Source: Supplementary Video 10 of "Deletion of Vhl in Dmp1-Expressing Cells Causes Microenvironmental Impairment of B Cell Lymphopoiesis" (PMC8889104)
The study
The authors use Dmp1-Cre; Vhl conditional knockout mice (Vhl cKO), in which the gene Vhl, a regulator of the cell's hypoxia response, is deleted in osteocytes and also in some late osteoblasts and mesenchymal stem cell subsets. They compare the bone marrow, its blood vessels and B cell development with those of control mice at several ages.

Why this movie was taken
It is the 6-week-old Vhl cKO example of the vessel permeability measurement; a separate movie shows a control of the same age. The calvarial (skull) bone marrow of a living, anaesthetised mouse is filmed by two-photon microscopy just after 70 kDa Rhodamine B Dextran is injected into the bloodstream behind the eye. The single greyscale channel appears to be this dye, with brighter meaning more signal. Contrast was adjusted for display. The printed clock runs from 5 s to 30 s over 11 frames, about 2.5 s apart if evenly spaced. Scale bar about 50 µm.

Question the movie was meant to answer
How is the dye distributed inside and outside the marrow blood vessels, and does this change over the recording?

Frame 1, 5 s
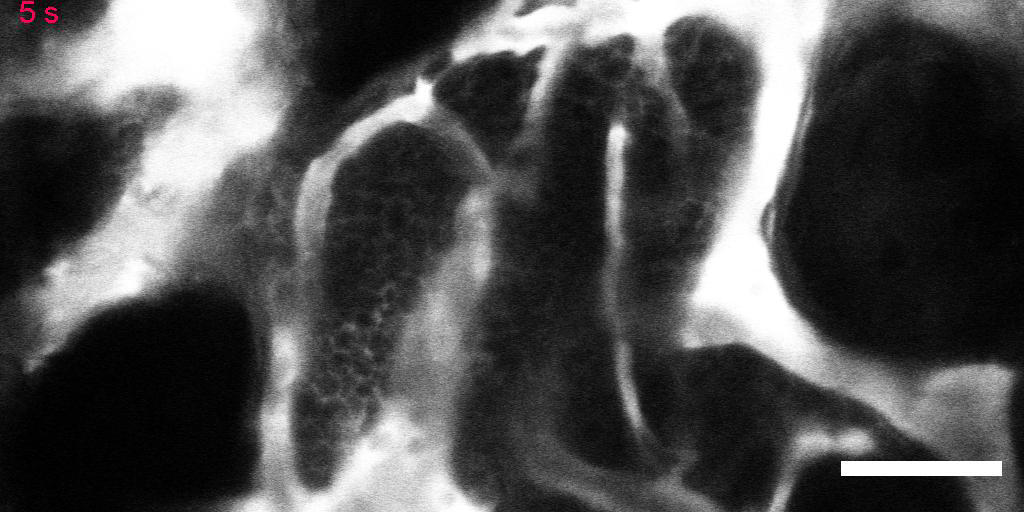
The skull marrow is a packed tissue of blood-forming cells threaded by vessels and enclosed in bone. Arterioles and capillaries feed wide, thin-walled sinusoids, whose leaky endothelium lets mature cells and some plasma macromolecules cross. 70 kDa dextran, about the size of albumin, normally stays largely in plasma at first, so its escape into the tissue reports how well the endothelium holds back large molecules. Losing Vhl stabilises HIF, which in other settings raises VEGF and can loosen vessels. Here the deletion is mainly in bone-lineage cells, so any vascular effect would probably be indirect.

By 5 s the dye has already filled the circulation: broad, irregular channels, probably sinusoids, are brightest, and a straight vessel about 5 µm wide, probably a capillary or small arteriole, runs through the marrow. Some dextran seems to be outside already. In the cord between two vessels it outlines dark, unlabelled cells as a fine honeycomb, as expected if it fills the spaces between them, and haze borders the large sinusoid in the close-up. Part of that haze could be vessel lying out of focus, but the honeycomb is harder to explain that way. The smooth, nearly black areas that exclude dye are probably bone.

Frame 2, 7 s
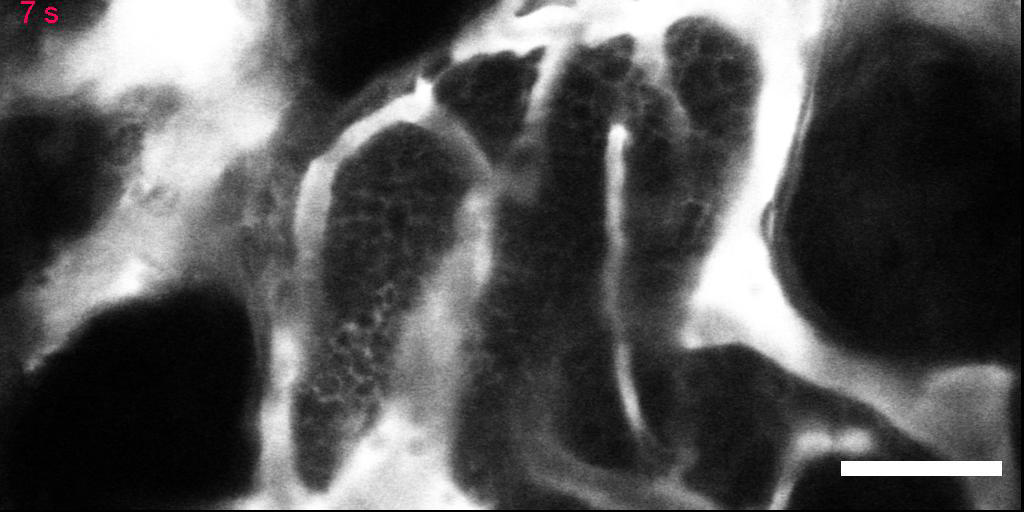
The marrow's extracellular space now holds more dextran. The cord between two vessels brightens by about a fifth along its length while the nearby bone stays black, so the gain is real even though this frame is also less grainy, which helps fine outlines show. The honeycomb that was clearest low in the cord now reaches up through most of it, and similar outlines surround cells in the small marrow islands near the top and beside the straight vessel. The cell bodies stay darker than the seams, so the dye is probably running through the narrow clefts between blood-forming cells rather than entering them. Plasma crossing sinusoidal endothelium and spreading over a few cell diameters could do this within seconds.

The large sinusoid in the close-up dims by roughly a tenth. Mixing of the injected dye into the whole blood volume could lower its plasma level there, but the arched vessel and the cord's inner vessel brighten over the same interval, so plasma dye does not simply fall everywhere; these narrower vessels may still be filling, or a small focus shift may contribute. The straight vessel keeps a sharp edge with no obvious halo, so leakage there is not evident.

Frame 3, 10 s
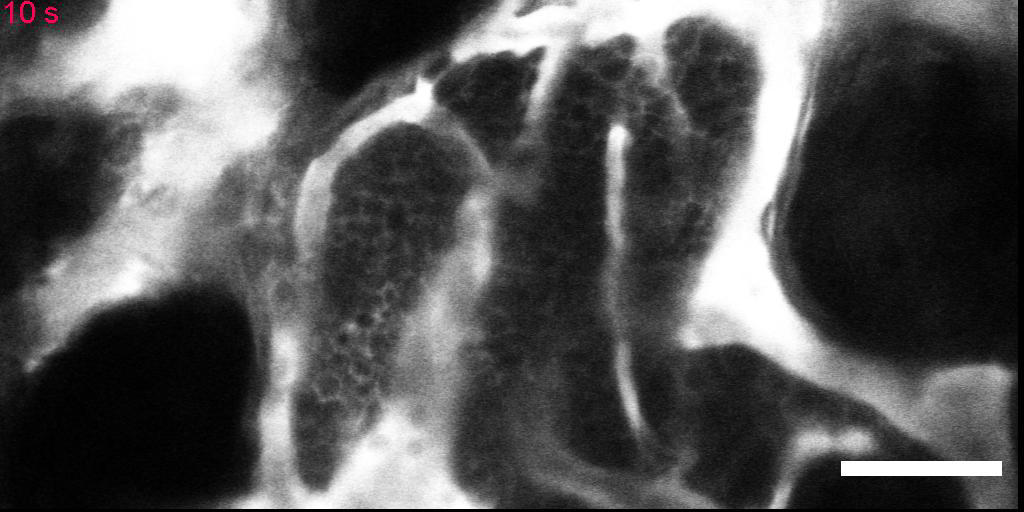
Dextran keeps building up throughout the marrow: the cord between the two vessels, the small islands near the top and the marrow beside the straight vessel all brighten by a similar proportion, roughly a tenth. The seams themselves stand out only a little more than before, most clearly around the upper end of the straight vessel, because the spots occupied by cells brighten almost as much. That is probably light from dye-filled clefts above and below the focal plane, since a cell that took up dye would lose its dark outline. The dark cell bodies are roughly 6 µm across, a size that fits packed blood-forming cells. The cord is about 40 µm wide, so dye entering from both sides has only about 20 µm to cover, plausible for diffusion over ten seconds or so, perhaps helped by fluid flow.

In the close-up, tissue beside the large sinusoid also shows brighter seams around dark cells, while the adjacent bone stays black, which argues against a simple overall brightening. The sinusoid's earlier dimming does not continue, so plasma dye is still plentiful enough to feed leakage. The straight vessel keeps its sharp edge.

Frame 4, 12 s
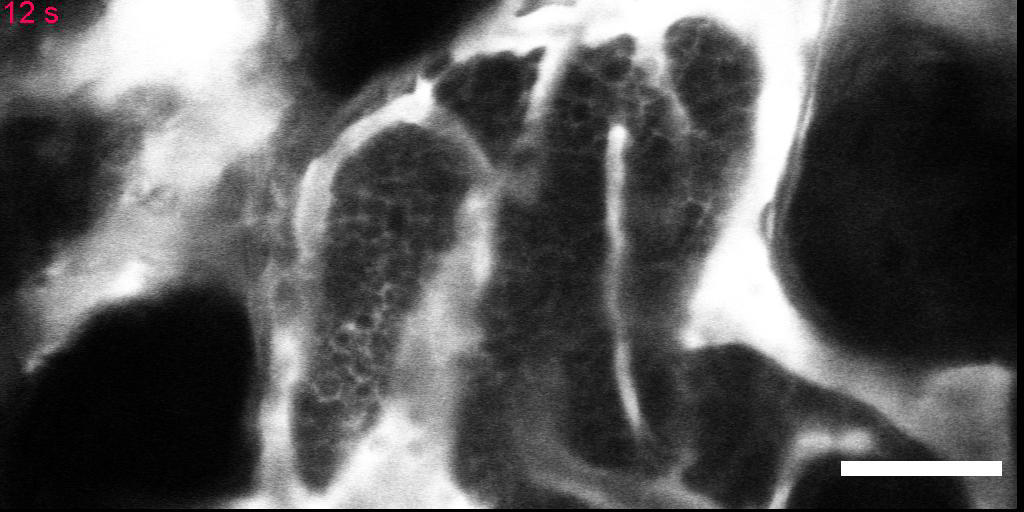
Dextran continues to enter the marrow's extracellular space, and the seams around cells sharpen strongly over this interval, in the upper and middle cord as well as in its lower part, where they are still brightest. Dye may cross the endothelium more readily near the lower cord, or the clefts there may be wider. Cells in the top islands are now more completely outlined, and a mesh is emerging in the marrow alongside the large right-hand sinusoid. Marrow between the cord's inner vessel and the straight vessel gains less in absolute brightness. The straight vessel still has no halo; in other marrow studies, arterial vessels hold back dextran better than sinusoids, so this pattern fits leakage mainly from sinusoids.

A dark, unlabelled body about 7 µm across, probably a leukocyte, now slips along the wall of the cord's inner vessel. It had hardly moved until 10 s; it then shifts about 4 µm toward the wide sinusoid below, and dye fills the bulge it leaves. Brightening at that bulge is therefore a cell making way for plasma, not leakage. In the close-up, the large sinusoid and the haze beside it barely change, so plasma still supplies plenty of dye.

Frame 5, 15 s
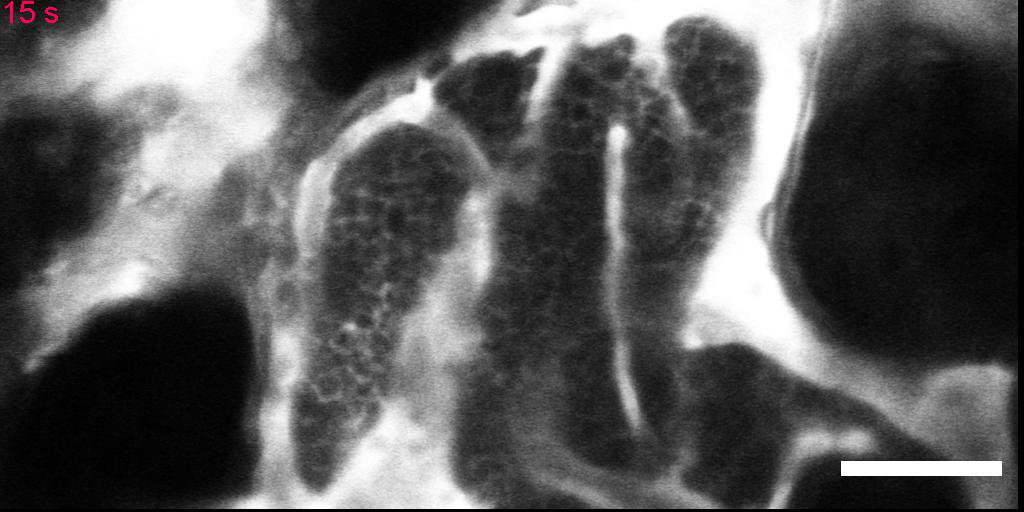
Dextran is still seeping into the marrow's extracellular space, and all parts of the cord share in it. Seams in the first bright patch low in the cord gain at least as much as those in its upper half, where they become more continuous and reach close beneath the arched vessel. Dye there is therefore not yet near a balance between entry from plasma and spread into neighbouring clefts. A faint mesh also begins to show in the marrow between the cord's inner vessel and the straight vessel, where the signal is weaker but climbs by a similar fraction. The bone stays black, so a general rise in display brightness is unlikely.

The dark body in the cord's inner vessel slides about 4 µm further along the wall toward the wide sinusoid, and the space behind it fills with labelled plasma. That smooth movement along the vessel fits a blood cell in loose contact with the endothelium. Marrow cell bodies still stand out dark against their seams, and the straight vessel still has no halo.

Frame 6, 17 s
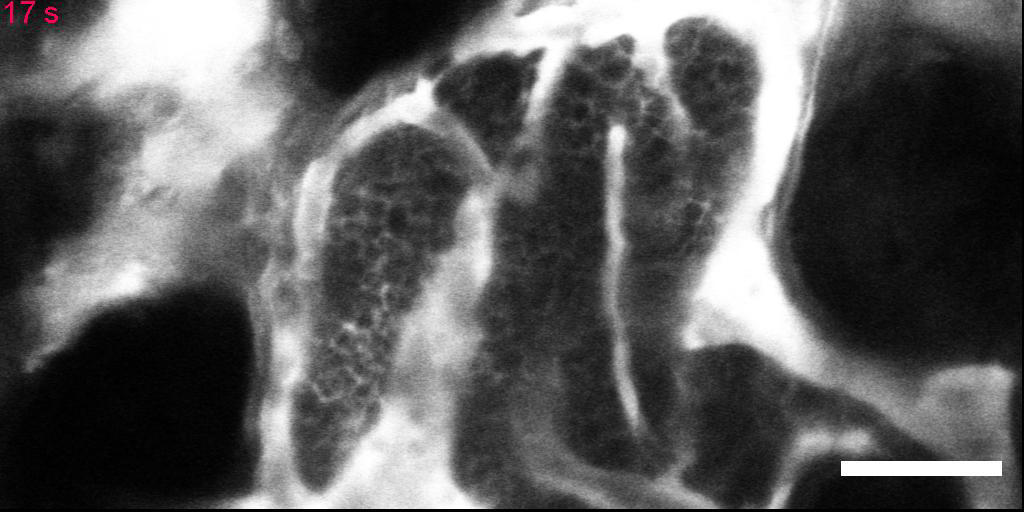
Dextran goes on filling clefts across the marrow. The lower patch of the cord still gains, the middle of the cord gains rather more, and seams in its upper half join into a more continuous mesh around the dark cells. The strongest step is in the small islands near the top and around the upper end of the straight vessel, where rings around cells become distinct, and several cells between the straight vessel and the large right-hand sinusoid are outlined too. Bone stays black, so most of this is extra dye, although a small focus shift may sharpen some outlines.

The pace is reasonable for diffusion: in brain, 70 kDa dextran moves at about 7.5 µm²/s between cells (PMC5578736), several times more slowly than in water, so crossing about 20 µm would take roughly ten seconds or somewhat longer. The large left-hand sinusoid dims only slightly, so plasma is still a steady source. The dark body in the cord's inner vessel slips another 3–4 µm along the wall. The straight vessel still has no halo, and the marrow cells remain darker than their outlines.

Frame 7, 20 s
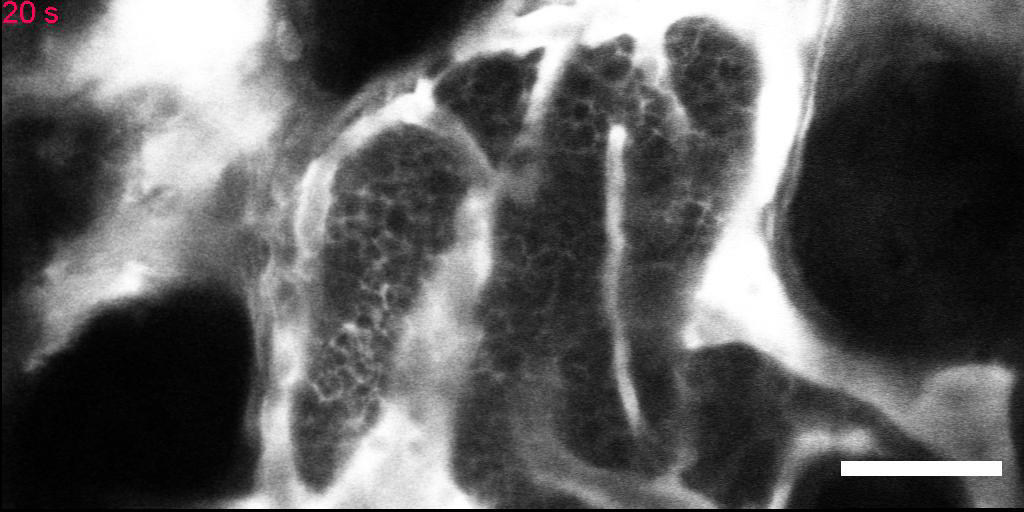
Dextran's spread is slowing, but it now shows plainly in marrow where it had been faint. Between the cord's inner vessel and the straight vessel, thin seams ring many cells that were barely separable before. The cord's mesh also stands out more, in its middle and upper parts and again in the lower patch. Average brightness of the cord rises by only about 3% over this interval, roughly half the previous step or less, and the cell bodies hardly change, so part of the crisper mesh probably comes from better focus rather than new dye. The top islands add little after their earlier jump.

In the close-up, dark cell-sized bodies in the strip between the large sinusoid and the cord's outer vessel stand out more clearly against bright surroundings, as expected if dye collects around cells without entering them. The dark body in the cord's inner vessel slides nearly 4 µm further toward the wide sinusoid. The straight vessel still lacks a halo, so the new seams near it may be fed by sinusoids, though a slow leak from it cannot be excluded.

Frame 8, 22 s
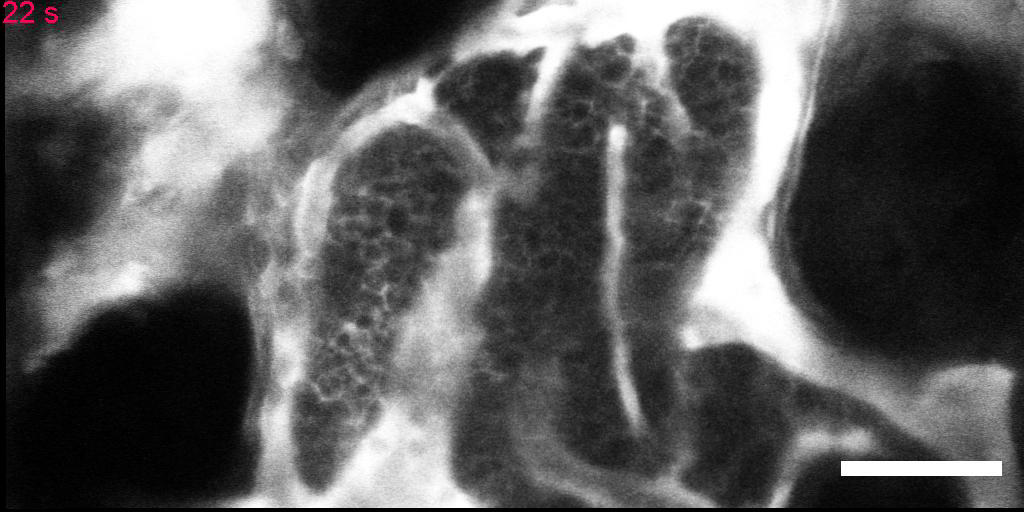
Dextran in the marrow still creeps up, without a new area filling. The cord brightens by a few percent as a whole, yet its seams stand out slightly less than at 20 s because the spaces between them rise more than the seams do. That combination fits a brief loss of focus on top of a small real gain, and it supports the view that part of the sharpness at 20 s was optical. A slight tissue movement in depth, perhaps from breathing, could do this.

The faint seams between the cord's inner vessel and the straight vessel persist, which supports real dye in those clefts. In the close-up, the large sinusoid and the dark cells beside it look much the same. The dark body in the cord's inner vessel moves only about 2 µm, its smallest step since it began to slide, as if it briefly holds on to the wall. Marrow cell bodies remain darker than their outlines, and the straight vessel still has no halo.

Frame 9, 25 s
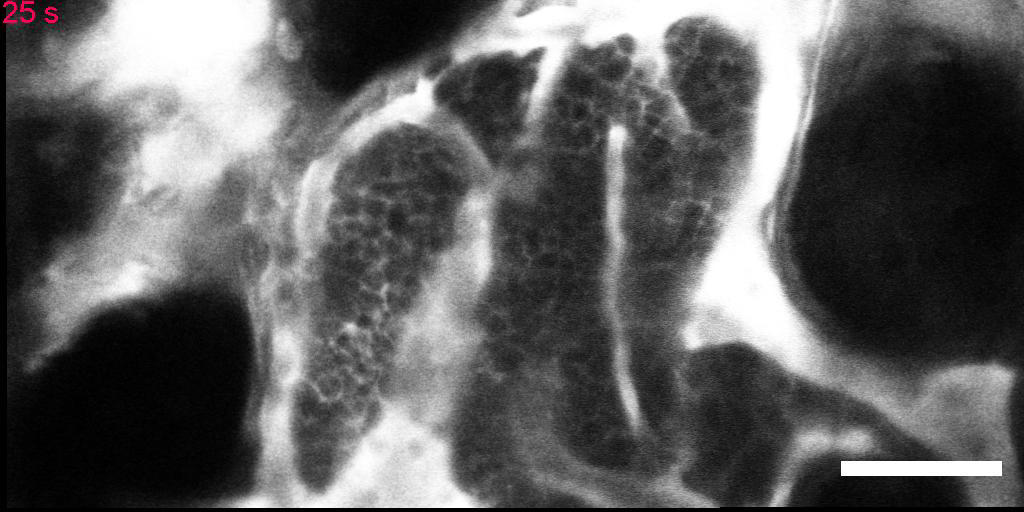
The dark body in the cord's inner vessel, probably a leukocyte, makes its largest move, about 9 µm in roughly 2.5 s, and reaches the mouth of the wide sinusoid below. A pause followed by a jump fits a cell that grips the endothelium and is then released into the current. Other dark spots farther into that sinusoid stay in place, so they may be cells stuck to its wall or marrow bulging into view.

Dextran in the clefts gains only slightly. The cord's mesh looks crisp again, so the softening at 22 s was probably a brief focus change rather than dye leaving, and faint seams persist between the inner vessel and the straight vessel. The clearer rise is now in the strip outside the cord's outer vessel, toward the large sinusoid. Beside that sinusoid, at the edge of bone, an oval body about 13 µm long brightens by about a tenth and is now plainly outlined. It is brighter inside than the tissue next to it, unlike the marrow cells, so it could be a small dye-filled pocket or a cell that took up dye; a shift in focus could also bring it into view. The straight vessel shows no halo.

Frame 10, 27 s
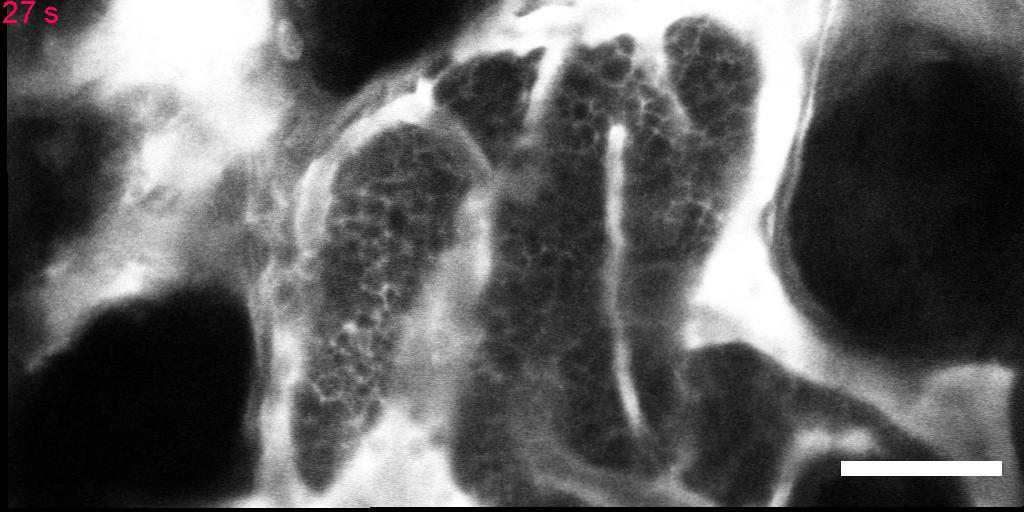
Dextran stays in the same clefts of the cord and islands, whose brightness is almost level. In the marrow between the cord's inner vessel and the straight vessel, a small branched seam persists without clear extension. The cord's mesh looks rougher mainly because this frame is grainier; its seams stand out about as much as before. Signal still climbs in a band between the arched vessel and bone, in the strip outside the cord's outer vessel, and in the oval body beside the large sinusoid. Dye may be collecting late along the bone surface there, although a slow change of focus could look similar.

The cord's inner vessel dims along both its hazy part and its brightest stretch, by about 5%, while the arched vessel holds steady and the straight vessel does not dim. A local change in that vessel's plasma or its depth in focus is therefore likelier than a general fall in plasma dye. The dark body at the mouth of the wide sinusoid moves another 4 µm or so into it. Marrow cells remain darker than their outlines, and the straight vessel shows no halo.

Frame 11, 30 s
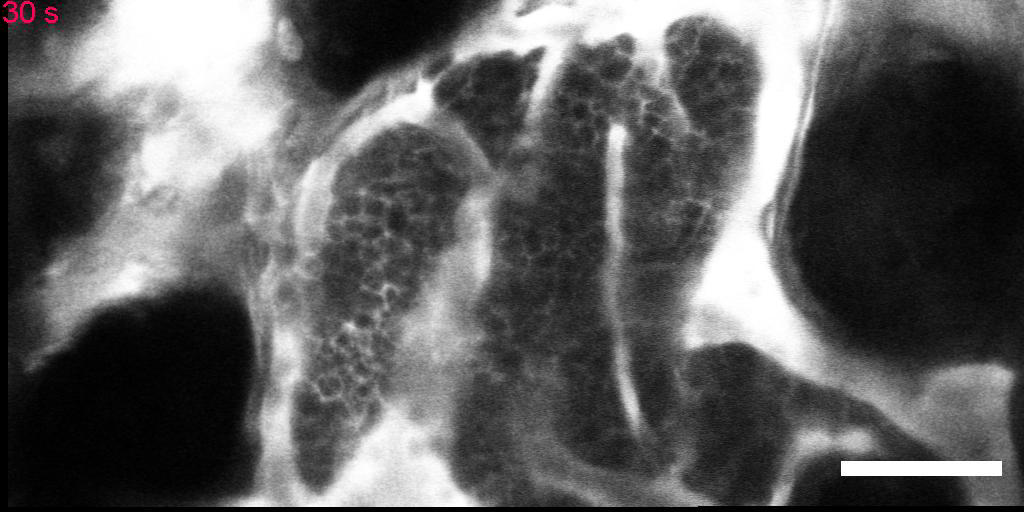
Dextran now outlines the cord's cells as an almost continuous mesh from the upper half down to the brightest lower patch, but the marrow there is scarcely brighter than at 27 s; the cleaner look mostly reflects less grain. In the close-up, several round dark cells in the strip beside the cord's outer vessel are ringed more clearly, and this strip, the band along bone outside the arched vessel and the oval body still brighten. The dark body from the cord's inner vessel creeps about 2–3 µm farther at the mouth of the wide sinusoid. It has covered about 35 µm since 5 s, much slower than typical leukocyte rolling in mesenteric veins (PMC3919751), so it may be dragging along the wall.

Across the recording, dextran was partly outside the vessels by 5 s, and the cord, islands and marrow near the straight vessel made more than four-fifths of their later gain by 20 s. The sinusoids still outshine the clefts, but clefts thinner than the focal slice would look dim even at plasma concentration, so balance cannot be judged. With no halo at the straight vessel, leakage is probably mainly sinusoidal. Whether Vhl loss changes it needs the matched controls.

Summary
Marrow sinusoids are wide, thin-walled vessels set among packed blood-forming cells and bone. Their endothelium normally keeps most large molecules in plasma but lets some through, so escaped 70 kDa dextran reports how well it holds them back. By 5 s, dextran had filled the vessels and already outlined cells in the lower part of the cord between two vessels. Signal then rose across the marrow while bone stayed dark. By 12 s, the mesh reached through most of the cord and into the small islands near the top. By 17–20 s, it was appearing in the dimmer marrow beside the straight vessel. These areas made more than four-fifths of their gain by 20 s; later rise was clearest outside the arched and outer vessels, toward bone and the large sinusoid. Dextran probably crosses mainly sinusoidal walls and then diffuses through the clefts between cells. Most marrow cells stayed darker than their outlines, so uptake is not evident. Meanwhile, a dark, cell-sized body, probably a leukocyte, slid along the cord's inner vessel into the wide sinusoid below.

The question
Most visible dextran stays inside the vessels, but a smaller part lies outside, in the clefts between marrow cells, and that part grows. Comparing 5 s with 12 and 20 s shows this best: the mesh spreads and brightens through the cord and top islands while bone stays black. From 20 to 30 s the same marrow rises much less. The movie answers the question clearly for where the dye goes, but only partly for rate, because focus may shift, the brightest vessels are saturated, and filling began before 5 s. Clefts thinner than the focal slice look dim whatever their dye concentration, so the movie cannot tell how close they are to balance with plasma. The 6-week control movie also shows little mesh at 5 s, a honeycomb by 10–12 s, and marrow still brightening at 30 s. Leakage as such is therefore not special to Vhl loss, and two display-adjusted fields cannot show which leaks more.

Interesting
1. The lower cord is outlined first and stays brightest (5–30 s), although it then fills on nearly the same time course as the rest. The neighbouring sinusoid may be locally leakier, or the clefts there wider. I am confident of the pattern but not the cause. Repeat injections with two dextran sizes, imaged in depth, then staining for endothelial junction proteins and fenestrae, could separate these.

2. The straight vessel shows no halo, and marrow between it and the cord fills weakly, though at a similar relative pace. It may be an arteriole or arterial capillary with a tighter wall. I am moderately sure it leaks less, but unsure of its type. Sca-1 labelling, flow direction and dye profiles across its wall would test this.

3. A dark body about 7 µm across hardly moves until 10 s, then travels along the inner vessel, covering about 35 µm by 30 s with a 9 µm jump between 22 and 25 s. I am confident it moves, and moderately sure it is a leukocyte held by the wall. Leukocyte and endothelial labels with faster imaging would test this.

4. Seams beside bone, next to the large right-hand sinusoid, are distinct by 12 s, while those outside the arched and outer vessels keep brightening to 30 s. An oval body about 13 µm long beside the large left-hand sinusoid brightens late (20–30 s). Dextran may enter a space along the bone surface, where Vhl-deleted bone-lineage cells could lie, and the oval could be a dye-filled pocket or a cell taking up dye. I have low confidence, since a focus shift could look alike. Second-harmonic imaging of bone with endothelial and Dmp1-lineage reporters would locate them.

